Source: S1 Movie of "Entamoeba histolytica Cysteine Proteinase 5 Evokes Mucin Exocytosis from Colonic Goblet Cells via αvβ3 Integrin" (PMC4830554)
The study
The authors put the gut parasite Entamoeba histolytica on LS174T cells, a human colonic adenocarcinoma line with a goblet cell character that makes MUC2 mucin, and ask which parasite factors and host cell signals control mucin release.

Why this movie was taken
It follows one host kinase, PKCδ, in living cells exposed to wild-type amoebae. LS174T cells were transfected with EGFP-tagged PKCδ (green) and infected 24 h later with live wild-type amoebae labelled with CellTracker Blue (blue). Green shows where the tagged kinase is; only transfected cells are green. Companion movies use other amoebae, a mutant kinase or a chemical stimulus. Single panel, live imaging. The printed clock runs from 00:00:00 to 00:07:38.580 over 148 frames, about 3.1 s apart on average. Scale bar 6.40 µm. The paper does not say how clock zero relates to adding the amoebae, or whether frames are single planes or projections.

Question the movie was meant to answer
Where is PKCδ in the host cell while wild-type amoebae are present, and does its distribution change over time?

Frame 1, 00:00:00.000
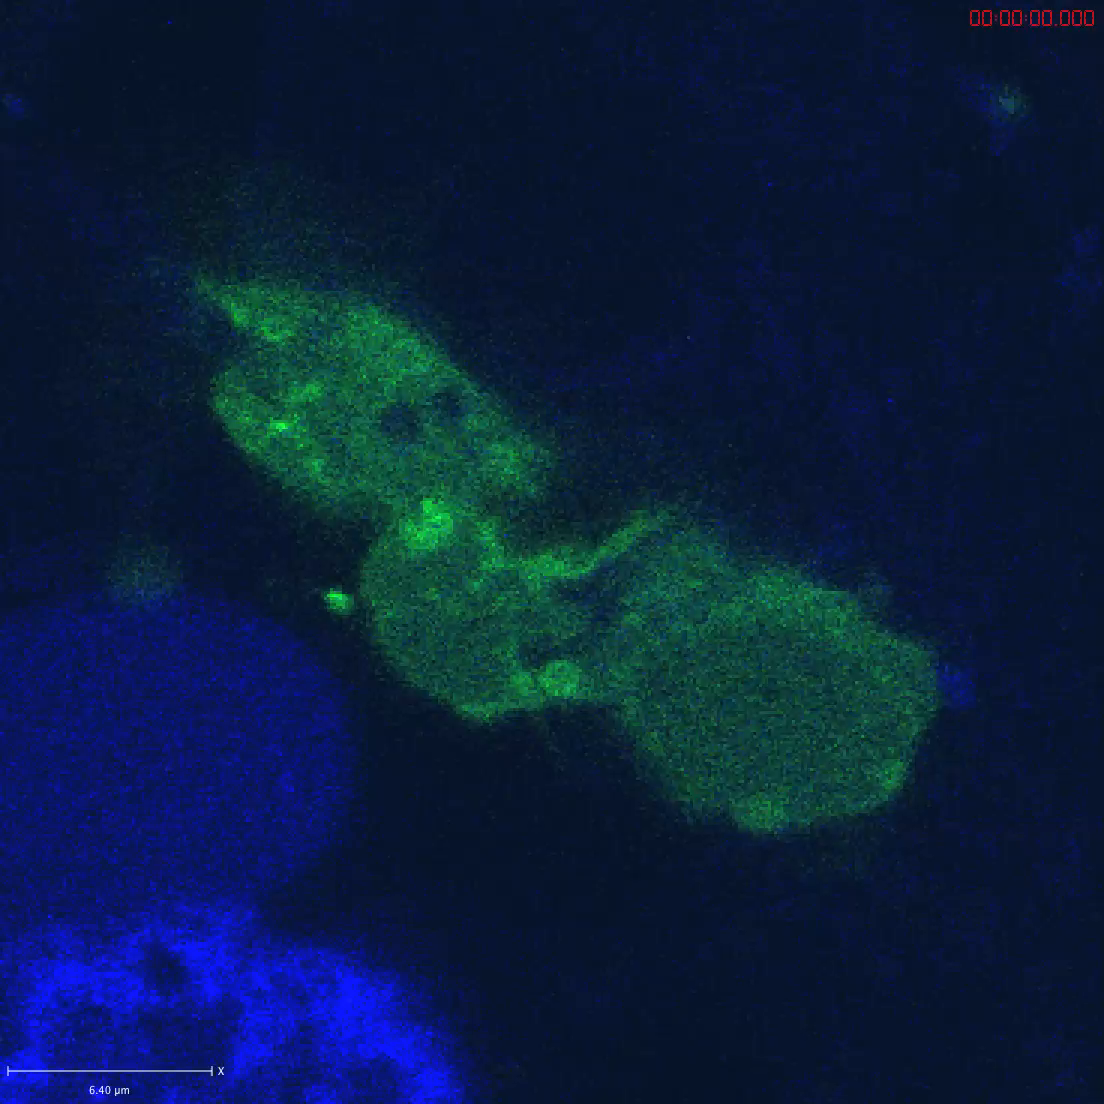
PKCδ is a lipid-activated kinase: it rests largely in the cytosol and, when receptors trigger diacylglycerol production, docks on membranes through its C1 domains. In other secretory cells it can phosphorylate MARCKS, loosening cortical actin so that granules reach the plasma membrane. A goblet-like cell could use this route to release MUC2, the mucin that normally keeps *Entamoeba* off the epithelium. The experiment asks whether amoebic contact or secreted factors, such as adhesins or proteases, move the kinase to the membrane.

At clock zero the tagged kinase fills the host cytoplasm diffusely, with no continuous bright rim. It is already concentrated in puncta, in a patch where the upper lobe meets the middle one, and along short edge segments; these could be membrane-bound kinase, folded membrane, or overexpressed protein in compartments. Small dark holes are probably vacuoles or mucin granules, and the large, evenly dim area in the lower lobe may be the nucleus. How many cells make up this group is unclear.

The amoeba lies beside them, its granular, vacuole-bearing endoplasm strongly labelled. The smooth, dimmer dome is probably a clear, organelle-free pseudopod extended toward the host. A narrow gap still separates them in this view. Without a pre-infection frame, this is a starting point, not a resting baseline.

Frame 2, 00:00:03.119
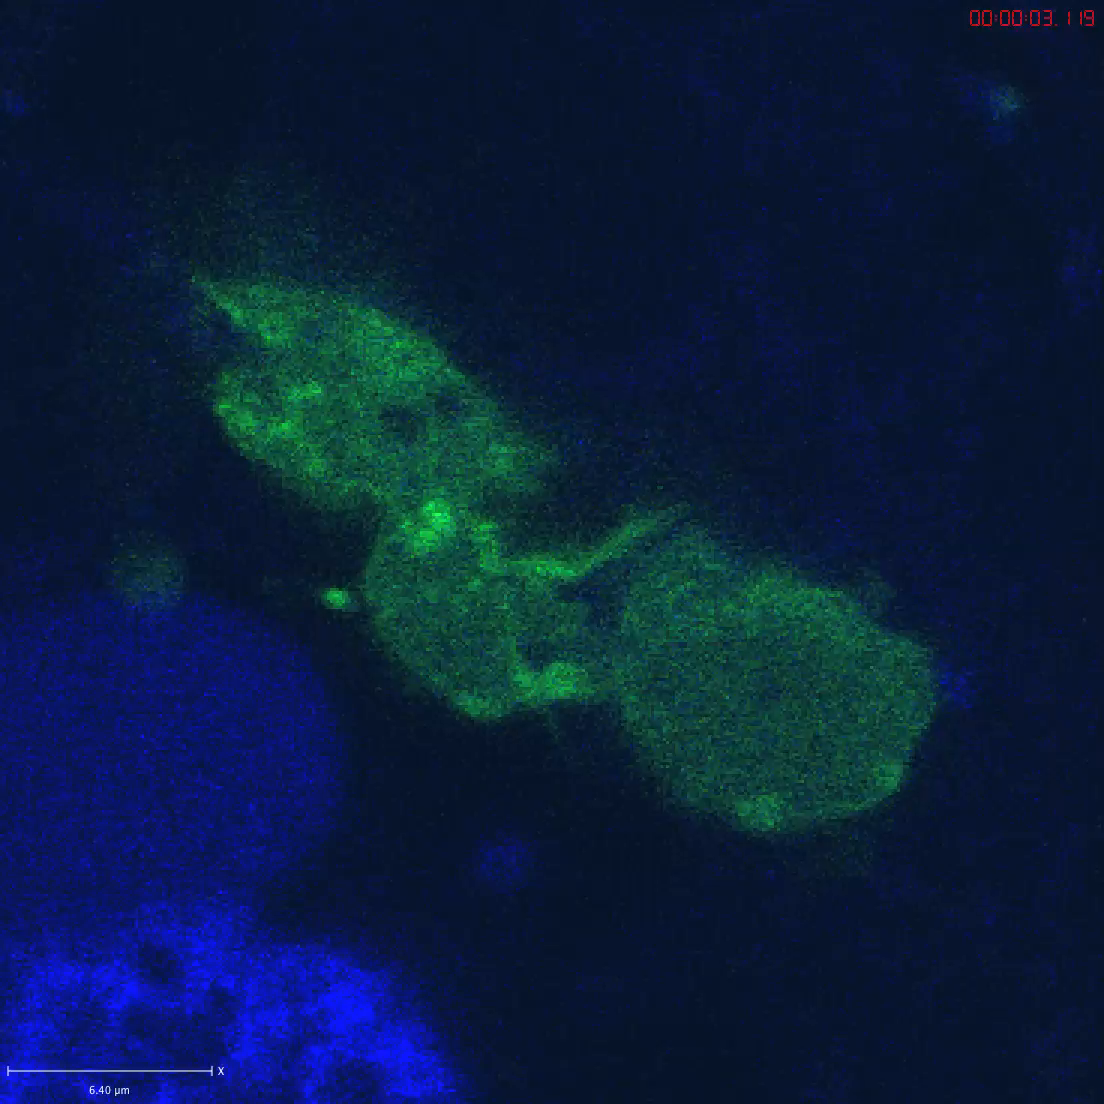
Three seconds on, PKCδ has not redistributed: the tagged kinase still fills the host cytoplasm, with the same bright patch at the junction of the upper and middle lobes and no continuous rim. Translocation driven by diacylglycerol can take seconds to minutes in other cells, so this short interval rules out very little.

The host surface is mobile. The notch at the far end of the upper lobe looks deeper, and the ring-like structure between the middle and lower lobes now reads as a broader bright patch. Membrane folds shifting, or moving through the focal plane, probably explain both better than new kinase recruitment.

The amoeba's smooth dome has drawn back slightly, by under half a micrometre, so it is not advancing on the host at this moment. A small, faint CellTracker-labelled body appears in the gap, perhaps the tip of another protrusion or a fragment entering focus. Contact is still not visible.

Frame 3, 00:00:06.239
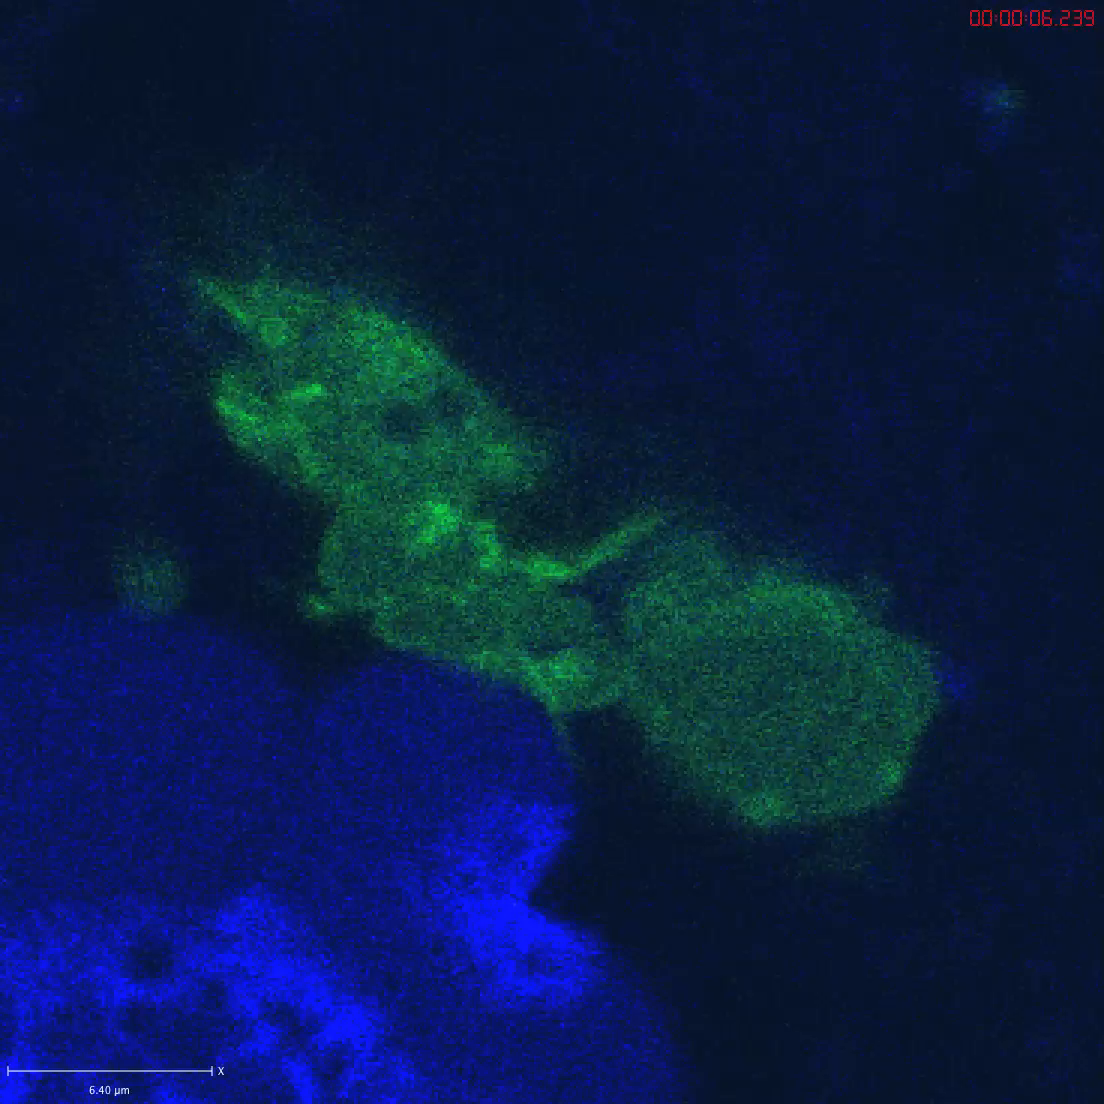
The amoeba has lunged: in about three seconds it pushed a smooth, weakly labelled lobe some 7 µm across the gap and up against the host's middle lobe. That speed, rounded shape and lack of granules fit a pressure-driven bleb, in which actomyosin contraction forces cytosol out where membrane loosens from cortex, the usual way *Entamoeba* moves. Granular endoplasm already fills part of the base. Some of the lobe may have entered from outside the focal plane; the faint body seen earlier in this spot was probably its tip.

The host yields mechanically. Its near edge is flattened and pushed back by roughly 1.5 µm, its side bulges outward, and a thin strand lies along the amoeba's flank. The surfaces now appear to touch, though adhesin binding cannot be seen.

PKCδ has not gathered into a rim at this contact. It remains diffuse, and the existing bright patches mostly shift with the deformed cell, so any signalling response has yet to show.

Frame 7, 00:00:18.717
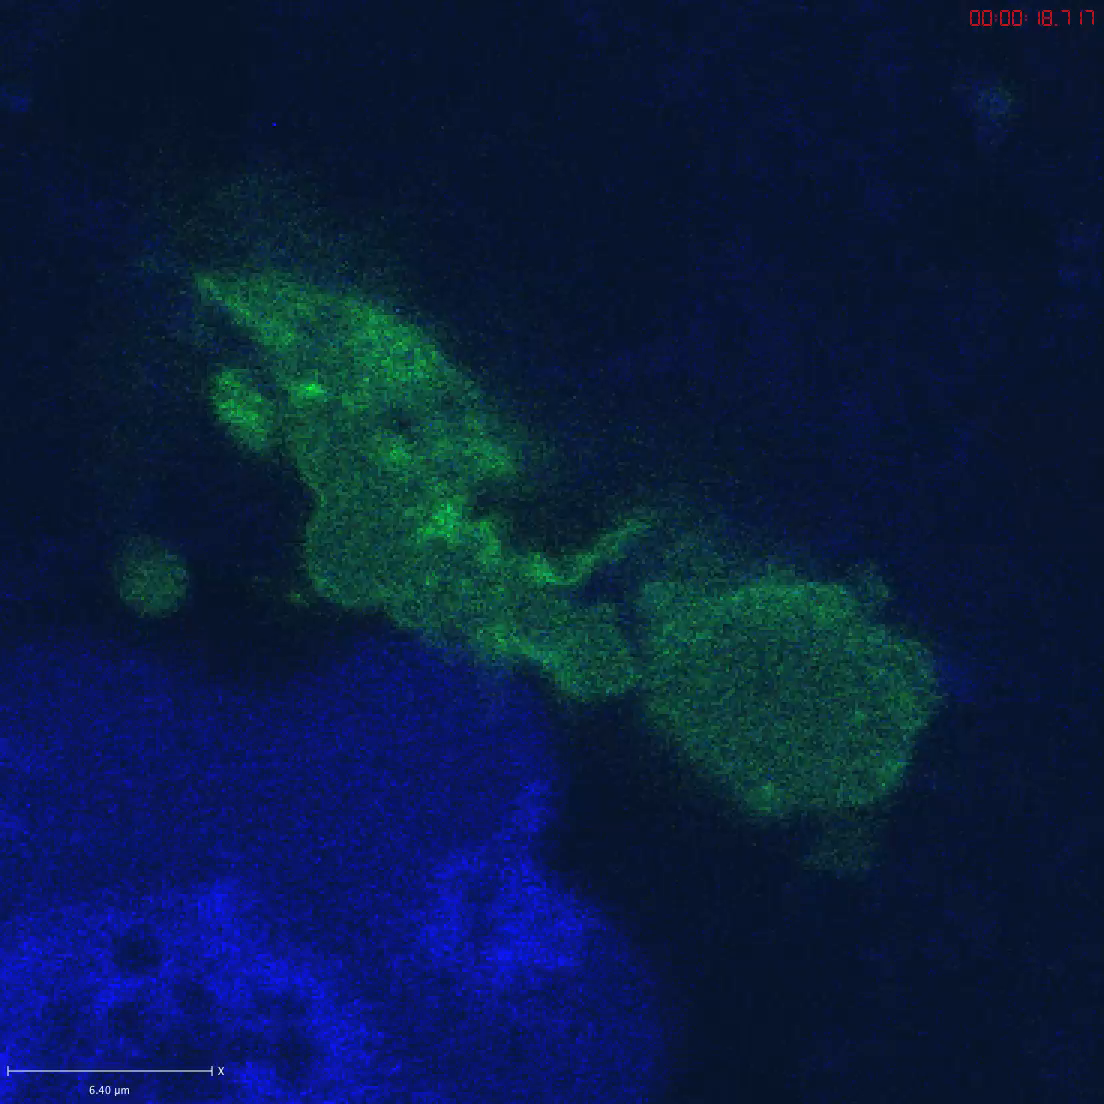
The amoeba's lunge has stalled, and over these 12 seconds it holds its lobe against the host rather than pushing deeper. The neighbouring dome recedes by almost 1 µm, and the brightly labelled endoplasm at the lobe's base spreads out and dims. Pressure has probably equalised as cytoplasm redistributes, though a shift in focus could contribute to the dimming.

The host surface keeps remodelling. The strand along the amoeba's flank lengthens by 9 s, then disappears, so it was probably a retraction fibre or fold that pulled back or left focus. The bright patch near it gives way to a smoother, rounded end on the middle lobe, which supports the membrane-fold reading over stable kinase recruitment. Meanwhile a cleft cuts across the upper lobe's edge, leaving a kinase-containing piece that looks separate in this view. It may still be joined out of plane, and the amoeba is not touching it here.

PKCδ still forms no continuous rim, at the contact or elsewhere, about 12 seconds after apparent contact.

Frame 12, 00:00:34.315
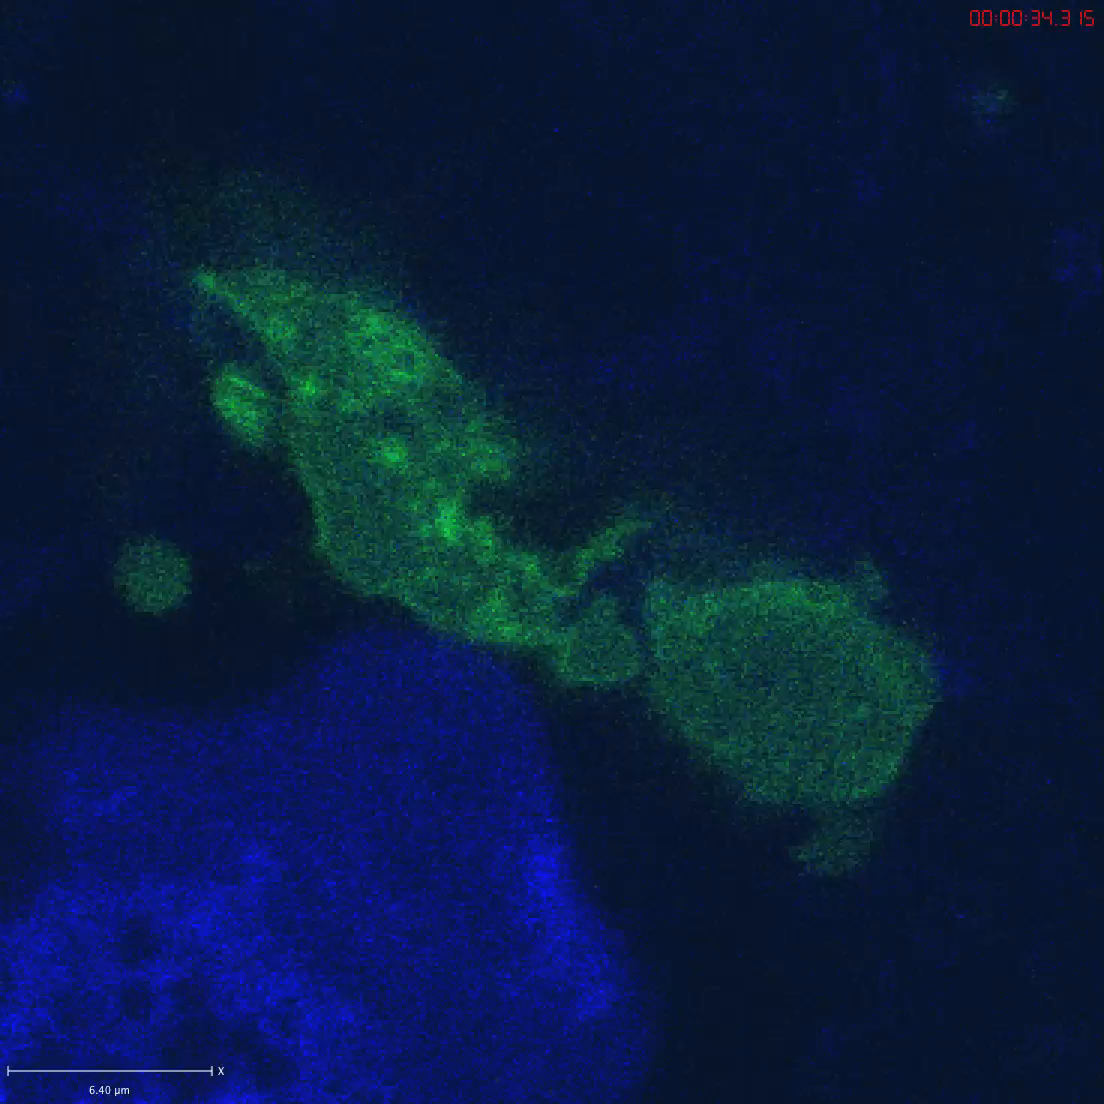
The amoeba is pulling back part of its front while keeping its hold on the host. The dome beside the contact lobe recedes by about 2 µm, mostly in the last 10 seconds and far more slowly than the lunge. Granular endoplasm enters this smooth region as it withdraws. Both fit an actomyosin cortex rebuilding under an old bleb and contracting it. The contact lobe stays put, and its notched outer flank smooths, so adhesion may be anchoring it, though its own pressure could also hold it there.

The host's middle lobe loses its blunt corner beside the contact, and a dark cleft nearly isolates its rounded end. Host contraction or amoebic traction could do this. A kinase-containing sphere near the dome does not follow the retreat, so it is probably not firmly attached; it may be a shed host bleb.

PKCδ stays diffuse with persistent puncta. About 28 seconds after apparent contact, the touched edge shows no clear enrichment.

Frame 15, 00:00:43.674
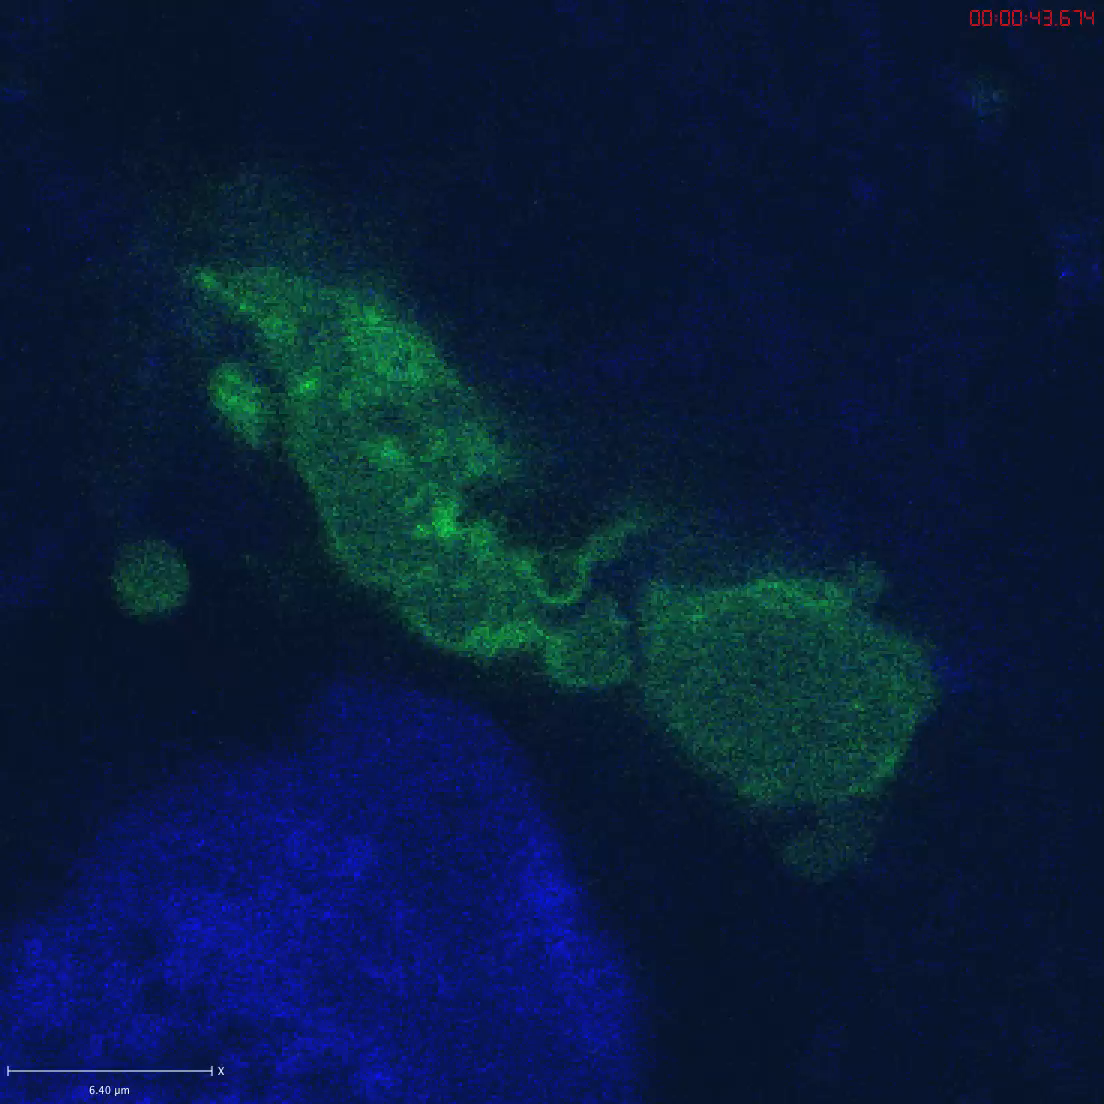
The amoeba is letting go: its contact lobe withdraws by about 1.5 µm, steadily over these 9 seconds, and opens a narrow gap at the host. The neighbouring shoulder collapses further, by up to 3 to 4 µm, while granular endoplasm moves into the smooth zone. This probably reflects cortical contraction and cytoplasm draining back into the body. No tether or host fragment follows the lobe in this view, so the adhesion I suggested earlier was weak, brief or already released.

The host's middle lobe bulges roughly half a micrometre into the vacated space, an elastic rebound that supports the earlier pushing. Its kinase-containing sphere stays behind, as before.

PKCδ remains mostly diffuse, but it now marks a short stretch of the formerly touched edge and a thin U-shaped strand beside the rounded end. Local membrane recruitment is possible; folded membrane or thin cytoplasm around a cleft is at least as likely, since a bright patch already lay there. A continuous rim is still absent.

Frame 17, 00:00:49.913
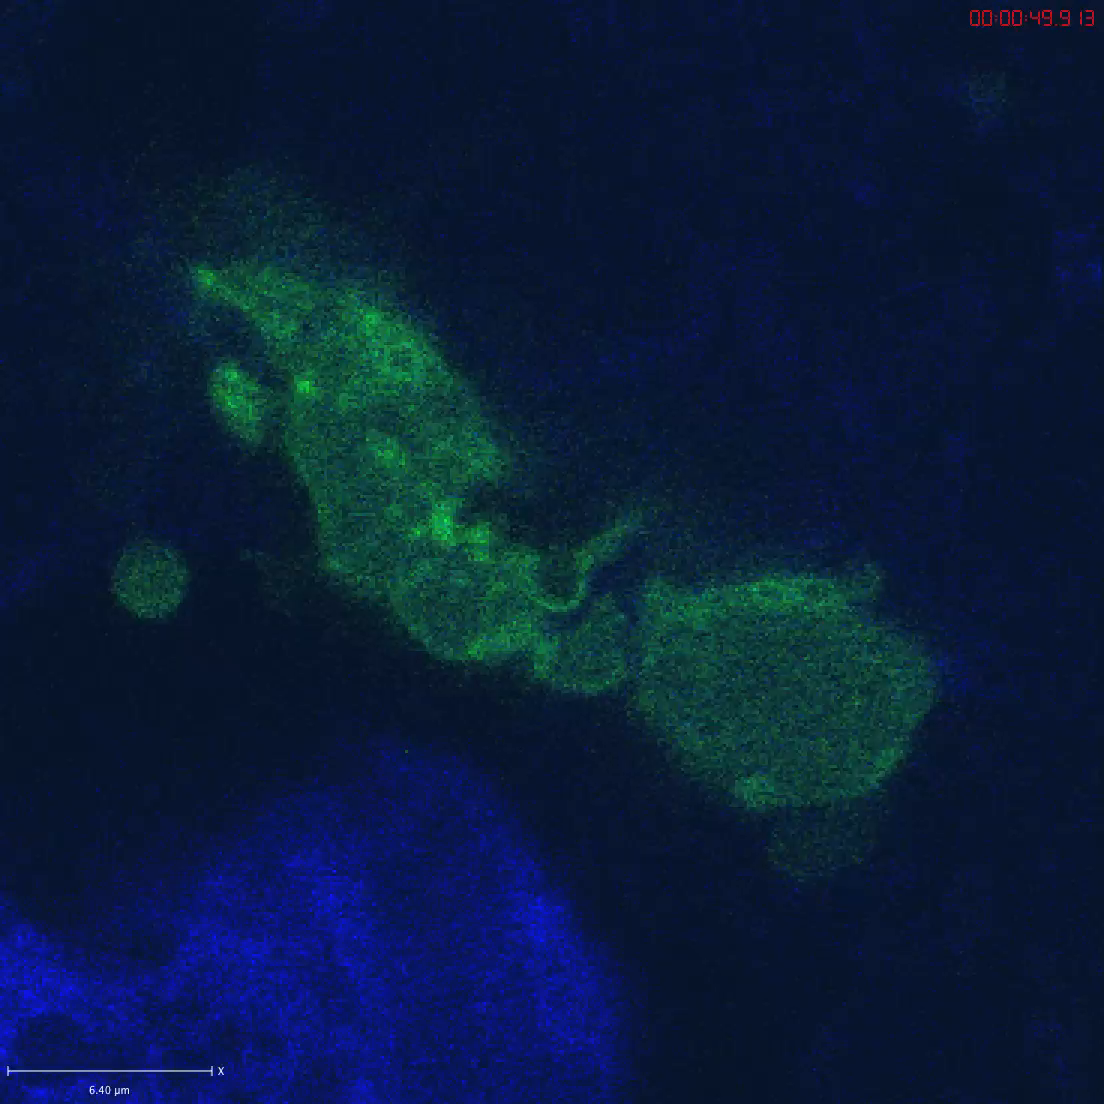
The amoeba has now disengaged and keeps retracting: its former contact lobe withdraws another 2 µm in 6 seconds, slightly faster than before, widening the gap to the host to 2 to 3 µm. The flank that carried the old dome falls back further, by up to about 4 µm, and a dark indentation opens in it between two masses of granular endoplasm. Cortical contraction, with cytoplasm draining toward another part of the cell, probably drives this. The lobe's fading edge suggests that some of it is also lifting out of focus.

The host does not follow. Its middle lobe keeps nearly the same reach, so the elastic rebound seems finished, but the formerly touched side rounds into a smooth bulge outlined by a faint arc. This could be a bleb where membrane has loosened from cortex, or a fold relaxing.

PKCδ shows no spreading recruitment. The U-shaped strand and the puncta persist, while the bright stretch at the touched edge is less distinct, which weakens the case for local recruitment there.

